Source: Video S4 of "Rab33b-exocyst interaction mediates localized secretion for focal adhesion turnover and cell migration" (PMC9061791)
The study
The authors ask which Rab proteins influence migration of cultured human cells, and study Rab33b using siRNA depletion, binding assays, secretion assays and live imaging of focal adhesions.

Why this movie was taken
It follows two proteins near forming focal adhesions. A live U2OS (human osteosarcoma) cell expresses mCherry-Exoc6 (red; Exoc6 is a subunit of the exocyst, a complex that tethers secretory vesicles to the plasma membrane), BFP-Rab33b (displayed green) and vinculin-GFP (displayed gray/white; marks focal adhesions). No knockdown is described for this cell. Cells were seeded on fibronectin-coated coverslips for 1 h and were spreading. Spinning disk confocal; the view is a magnified boxed region of one cell. Four panels, left to right: Exoc6, Rab33b, vinculin, and the merge carrying the clock. One frame per minute, 0 to 10 min. No scale bar is visible in the supplied frames.

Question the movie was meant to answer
Where are the Exoc6 and Rab33b signals relative to each other and to vinculin-marked focal adhesions, and does this change over time?

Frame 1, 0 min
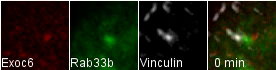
A spreading U2OS cell grips fibronectin through integrins, whose cytoplasmic tails recruit talin and then vinculin, linking them to actin; adhesions under actomyosin pull typically grow into elongated plaques. Spreading also requires membrane and cargo delivery. In other work, Rab GTPases in their GTP-bound form sit on vesicles and recruit effectors, and the exocyst, which includes Exoc6, tethers secretory vesicles to the plasma membrane before SNAREs fuse them. Rab33b is best known at the Golgi and in autophagy (PMC6719199), so finding it near adhesions would suggest a role in peripheral traffic. The movie asks whether Rab33b and Exoc6 meet at adhesions, and when.

At 0 min the cell already has several vinculin plaques, most of them elongated. The most intense has a concentrated end, and Rab33b is enriched just beyond it, touching but largely not overlapping it. A weaker Exoc6 spot lies beyond Rab33b, farther into the cell, so the three proteins line up as neighbours rather than coinciding. Diffuse Rab33b thins toward the outermost plaques, so the cell edge probably lies there and Rab33b sits at the plaque's inward end. These spots may be carriers approaching the adhesion, but one frame shows neither movement nor fusion. Exoc6 is weak, though this spot is nearly twice as strong as any other speck in the field.

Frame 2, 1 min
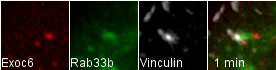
Exoc6 is becoming more concentrated around this adhesion, while Rab33b stays beside it in a weaker, more drawn-out patch. The Exoc6 spot inward of the plaque has nearly doubled in strength while hardly moving. A second, fainter spot has appeared against the plaque's inward end. Rab33b still abuts the vinculin but now stretches toward the first Exoc6 spot; the two remain neighbours with little overlap.

Exocyst subunits probably gathered on carriers or at membrane sites here. In other work, exocyst tethering usually lasts only seconds before fusion, about 10 to 14 s in mouse mammary cells (PMC6277416), so a spot present in both frames could be a lasting site or successive carriers; one-minute sampling cannot tell. Rab33b may have spread along membrane or partly dissociated. Diffuse Rab33b in the cell has not dimmed, so bleaching is an unlikely reason.

Vinculin rises by about a quarter or more at the plaque's inward end, with a short wisp pointing inward, while the outer half stays the same. The adhesion is therefore gaining vinculin on the side where Rab33b and Exoc6 lie, although one coincidence does not show that delivery caused it.

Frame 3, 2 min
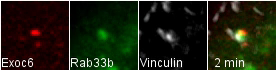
Exoc6 and Rab33b now meet at the inward end of this adhesion. The main Exoc6 spot has vanished from its position farther into the cell. A stronger one sits beside the plaque and partly overlaps Rab33b, which has drawn back from its stretched shape into a compact patch against, and partly over, the vinculin. The simplest reading is that one Exoc6-bearing carrier moved to the adhesion, a distance vesicles elsewhere easily cover in a minute; loss of one spot and assembly of another would look the same. Either way, the main spot was not a fixed site. The fainter Exoc6 spot stays near its earlier place.

Rab33b and Exoc6 could now share a membrane, with Rab33b perhaps helping place exocyst there, but overlap at this resolution does not prove binding, and fusion is not seen. The plaque keeps its place and elongated form, with vinculin slightly less concentrated at its core, so the regrouping is mainly in the trafficking proteins.

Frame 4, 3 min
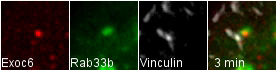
Rab33b and Exoc6 now behave as a pair, separating from the adhesion while staying together. Rab33b has withdrawn from the vinculin core into a compact, slightly elongated patch just to its inner side, and Exoc6, now a tighter spot, has shifted a shorter way in roughly the same direction. They overlap somewhat more than at 2 min, although Rab33b still extends beyond Exoc6. This joint shift strengthens the idea of a shared carrier or membrane patch, perhaps one that has not yet fused; two carriers close together, or motion between channel exposures, could also explain the offset. It also suggests that Rab33b's overlap with vinculin was brief.

The fainter Exoc6 spot beside the plaque has dimmed but remains, now against the base of a vinculin tail. Another weak one appears farther into the cell, but nothing links the two. Vinculin has lost its diffuse fringe on the flank facing the pair and forms a sharper, thin tail extending inward from its core. This is probably adhesion growth along a pulling actin bundle, as known elsewhere, though a small focus change could contribute.

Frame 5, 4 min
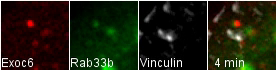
The Rab33b–Exoc6 pair appears to split, with most Exoc6 parting from most Rab33b. The strong Exoc6 spot now lies farther toward the cell edge, in the gap between this adhesion and the outer plaques, with only a small, faint Rab33b spot beside it. The larger Rab33b patch remains near its previous place, dimmer and slightly farther inward, next to a new weak Exoc6 spot. The faint Exoc6 spot by the plaque's inward end is still there.

A carrier may have divided, or pulled away from a Rab33b-rich membrane while keeping a little Rab33b; two carriers that had lain close together would look similar. The persistent Exoc6 spot gives no sign of having fused and dispersed, so it is probably still a mobile carrier, though replacement by another cannot be excluded.

Vinculin has regained its diffuse fringe on the flank where the pair lay at 3 min. A similar fringe was present from 0 to 2 min, so this is a return rather than new growth, and it gives little reason to credit delivery. The inward vinculin tail has mostly faded, so my suggestion of adhesion growth there is weakened. Outer plaques have lost roughly a third or more of their vinculin while the main plaque has not.

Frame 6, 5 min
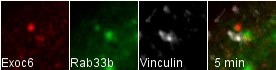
Rab33b and Exoc6 are returning toward the adhesion as two separate groups, each carrying both proteins in unequal amounts. The strong Exoc6 spot has moved partway back from the gap toward the plaque, and the faint Rab33b spot has kept beside it on the same flank. That joint movement makes a shared carrier, or two linked ones, more likely than chance proximity. The larger Rab33b patch has also moved back, now more concentrated and touching the plaque's inward end, with a weak Exoc6 spot at its edge. Rab33b's contact with vinculin therefore recurs, rather than being the single brief visit I suggested at 3 min. Its recovery also argues against bleaching as the main cause of the dimming at 4 min.

The main plaque hardly moves, so these carriers are probably shuttling around a stable adhesion; no fusion is evident. The outer plaques have lost vinculin, and one has thinned to a thread, suggesting selective disassembly, although local focus could contribute.

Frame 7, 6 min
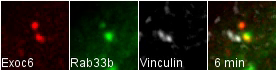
Exoc6 is building up on the Rab33b-rich membrane just inward of the adhesion. The weak Exoc6 spot there has become strong and slightly elongated, and it now largely coincides with a compact, more concentrated Rab33b patch that has hardly moved. Because Rab33b was already there, this order fits Rab33b-marked membrane gathering exocyst; Exoc6 is known as an effector of another Rab, Rab11 (PMC8214760). Arrival of another Exoc6 carrier or a shift into focus could also contribute. Simple transfer from the neighbouring Exoc6 spot is unlikely, since that spot stays strong.

The neighbouring spot has moved roughly alongside the adhesion, and its faint Rab33b companion has moved the same way and closed most of the gap, so the two nearly coincide. This second joint movement strengthens the case for one carrier or two linked ones. Neither group has visibly dispersed as fusion would predict.

Vinculin has lost the inward fringe that returned at 4 min, and the plaque's inward end has lost about a third of its signal while the outer half gained. Its contact with Rab33b is reduced, and lasting inward growth is not supported. The thread-like outer plaque is now a short remnant, but its total vinculin has not fallen further, so it may have contracted rather than continued to disassemble; the plaque next to it has dimmed again.

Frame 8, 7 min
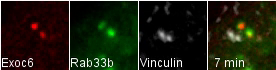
Rab33b and Exoc6 are moving together on the membrane inward of the adhesion. Their shared spot has left the plaque's inward end and shifted sideways, closer to the second pair, with the two signals still nearly coincident. Such a joint move favours one carrier over chance overlap. It has lost about half of its Exoc6 and become more compact, while Rab33b remains strong. The neighbouring Exoc6 spot hardly dims, so general bleaching is unlikely; some exocyst may have dissociated, or the carrier may have shifted slightly in depth.

The neighbouring pair barely moves, but its Rab33b is now clearer and more drawn out, and lies slightly off Exoc6 again. Rab33b may be accumulating there, perhaps transferred from the other group, though no connection is visible. Neither group shows clear dispersal suggesting fusion.

Vinculin is broader and stronger in the main plaque's outer part, which now slightly exceeds the inward end that had been the most intense since 0 min. The adhesion is therefore shifting its vinculin outward, away from Rab33b. Outer vinculin streaks have also become clearer, including along the line that had thinned, weakening my case for steady disassembly; focus or fluctuating recruitment could explain both.

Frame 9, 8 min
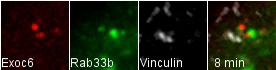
Rab33b and Exoc6 are separating again beside the adhesion. From their shared spot, Exoc6 has shifted back toward the plaque's inward end while Rab33b, now larger and stronger, has moved the other way, leaving them touching with only partial overlap. This weakens my one-carrier reading from 7 min: either two linked membranes are parting or one is sorting the proteins into different domains, although motion between channel exposures could add to the offset. Rab33b gains without matching Exoc6, so their recruitment is not tightly coupled.

In the neighbouring pair, Exoc6 stays strong and nearly still, but Rab33b has become compact and slid toward the adhesion, loosening that association too. Farther into the cell, a weak Rab33b spot appears close to a faint Exoc6 spot, possibly a new or budded carrier.

The main plaque holds its place. The thinned outer vinculin line is now a continuous, stronger streak, so lasting disassembly there was wrong; vinculin has probably been re-recruited to an adhesion that never fully dissolved, or focus has returned.

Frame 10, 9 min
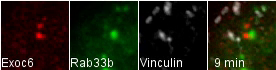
Exoc6 is building up again near the inward end of the adhesion, beside the large Rab33b patch, although the two proteins stay as far apart as at 8 min. The weak Exoc6 spot there is now the strongest, in almost the same place, and Rab33b remains pressed against its side with partial overlap. Two neighbours that hold their spacing for a minute fit linked membranes or adjoining domains better than carriers drifting apart.

The neighbouring Exoc6 has lost about half its signal and lies farther from the plaque, and its Rab33b partner has faded to a trace on the same side. That carrier may have lost exocyst and Rab33b together, partly fused or moved out of focus; one-minute sampling hides which spot is which.

The main plaque has lost much of its vinculin, about half at the inward end beside Rab33b and less in the outer half, leaving a core, a small inward focus and a faint tail. Meanwhile the outer plaques have strengthened, one about twofold, so bleaching or general focus loss cannot explain the change and the cell is probably shifting adhesion toward its edge. Two small Rab33b spots appear at an outer cluster where a second plaque has emerged; one overlaps that plaque, here without clear Exoc6. Rab33b may therefore visit several adhesions, though focus could reveal both.

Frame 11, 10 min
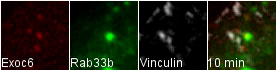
Exoc6 has largely left the membrane beside the adhesion, while Rab33b has concentrated further on it. The strong Exoc6 spot survives only as a weak one in almost the same place. Rab33b has shifted toward the plaque and now covers that weak spot, so the two come together just as Exoc6 fades. Exocyst release from a persisting Rab33b membrane would explain this. In other work, several exocyst subunits leave about a second after fusion (PMC6277416), so fusion of part of it is possible, but the compact Rab33b patch clearly has not dispersed. Rab33b's gain argues against simple focus loss, and diffuse Exoc6 in the cell has not dimmed, which argues against bleaching.

Other weak Exoc6 spots lie near the plaque and its inward tail, without matching Rab33b. Another, in the gap toward the outer plaques, has a very faint Rab33b signal with it and may be what remains of the second pair.

Vinculin has partly recovered at the plaque's inward end and tail, probably reinforcing the adhesion inward along actin, though earlier tails faded. The two outer Rab33b spots have moved apart and neither now clearly overlaps vinculin, suggesting a brief visit.

Overall, Rab33b and Exoc6 meet repeatedly, with changing overlap, near an adhesion that persists but has lost much vinculin from its inward end; the movie does not show that they cause its remodelling.

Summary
A spreading cell grips fibronectin through integrin adhesions, where vinculin helps couple talin to actin. In other work, Rab GTPases mark membrane carriers and exocyst tethers secretory vesicles before fusion. Here one vinculin plaque, already formed at 0 min, held its place for 10 min. Its vinculin shifted: the inward end was strongest at 1 min, was overtaken by the outer half at 7 min, and held less than half its starting signal at 9–10 min. A Rab33b-rich membrane stayed within a short distance of that end, drifting and changing strength. Exoc6 came and went: farther inward at 0–1 min and faint at first, it met Rab33b at 2 min and overlapped it strongly at 3 min. By 4–5 min most Exoc6 lay apart with a faint Rab33b companion, while the main Rab33b patch stayed by the plaque. Exoc6 built up on that patch at 6 min, moved with it at 7 min, lay beside it at 8–9 min while strengthening again, and faded at 10 min, when Rab33b was compact and strong. One reading is that exocyst repeatedly loads onto and leaves a longer-lived Rab33b membrane; successive carriers would look similar. Fusion was not shown, and vinculin changes did not consistently follow these meetings.

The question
Rab33b and Exoc6 repeatedly meet beside one vinculin adhesion, mostly at its inward end and mostly adjoining vinculin rather than coinciding with it; Rab33b clearly overlaps vinculin there only at 2 min. Their relationship changes: neighbours at 0 min, overlapping at 3 min, largely separate at 4–5 min, nearly coincident at 6–7 min, side by side at 8–9 min, and at 10 min a weak Exoc6 spot lies within strong Rab33b. The movie answers the location question fairly clearly for this adhesion, but the dynamics only partly. One-minute sampling cannot securely track spots, and overlap does not prove binding or fusion. The plaque existed from the start, so a link to adhesion formation is not shown, and one region of one cell cannot establish generality.

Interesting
1. Rab33b persists while Exoc6 fluctuates. A second Rab33b patch, cut by the crop's lower edge, shows no clear matching Exoc6 at most times from 3 min, although a weak Exoc6 spot appears to coincide with it at 4 min. Rab33b may mark membrane that recruits exocyst only under some conditions. Moderate confidence in the pattern, low in the mechanism; test with second-scale imaging and GTP-locked or inactive Rab33b.

2. Paired signals are often offset, and at 8 min in opposite directions for the two main pairs. Uniform channel misalignment cannot explain both. The second pair's gap also closed at 6 min and reopened. Separate domains, linked vesicles or motion between exposures could explain this. Low to moderate confidence; test with simultaneous super-resolution imaging or correlative electron microscopy.

3. Vinculin is redistributed between adhesions. One outer line lost about 85% of its vinculin by 5 min and regained most of it along the same path by 9 min, without obvious Rab33b or Exoc6 there, while the main plaque changed little until it lost its inward vinculin later. Vinculin may reload onto a surviving integrin–talin scaffold as tension shifts. Moderate confidence in the pattern, since the two moved differently, but local focus could contribute; test by TIRF imaging of talin, vinculin and a tension sensor, with acute myosin inhibition.

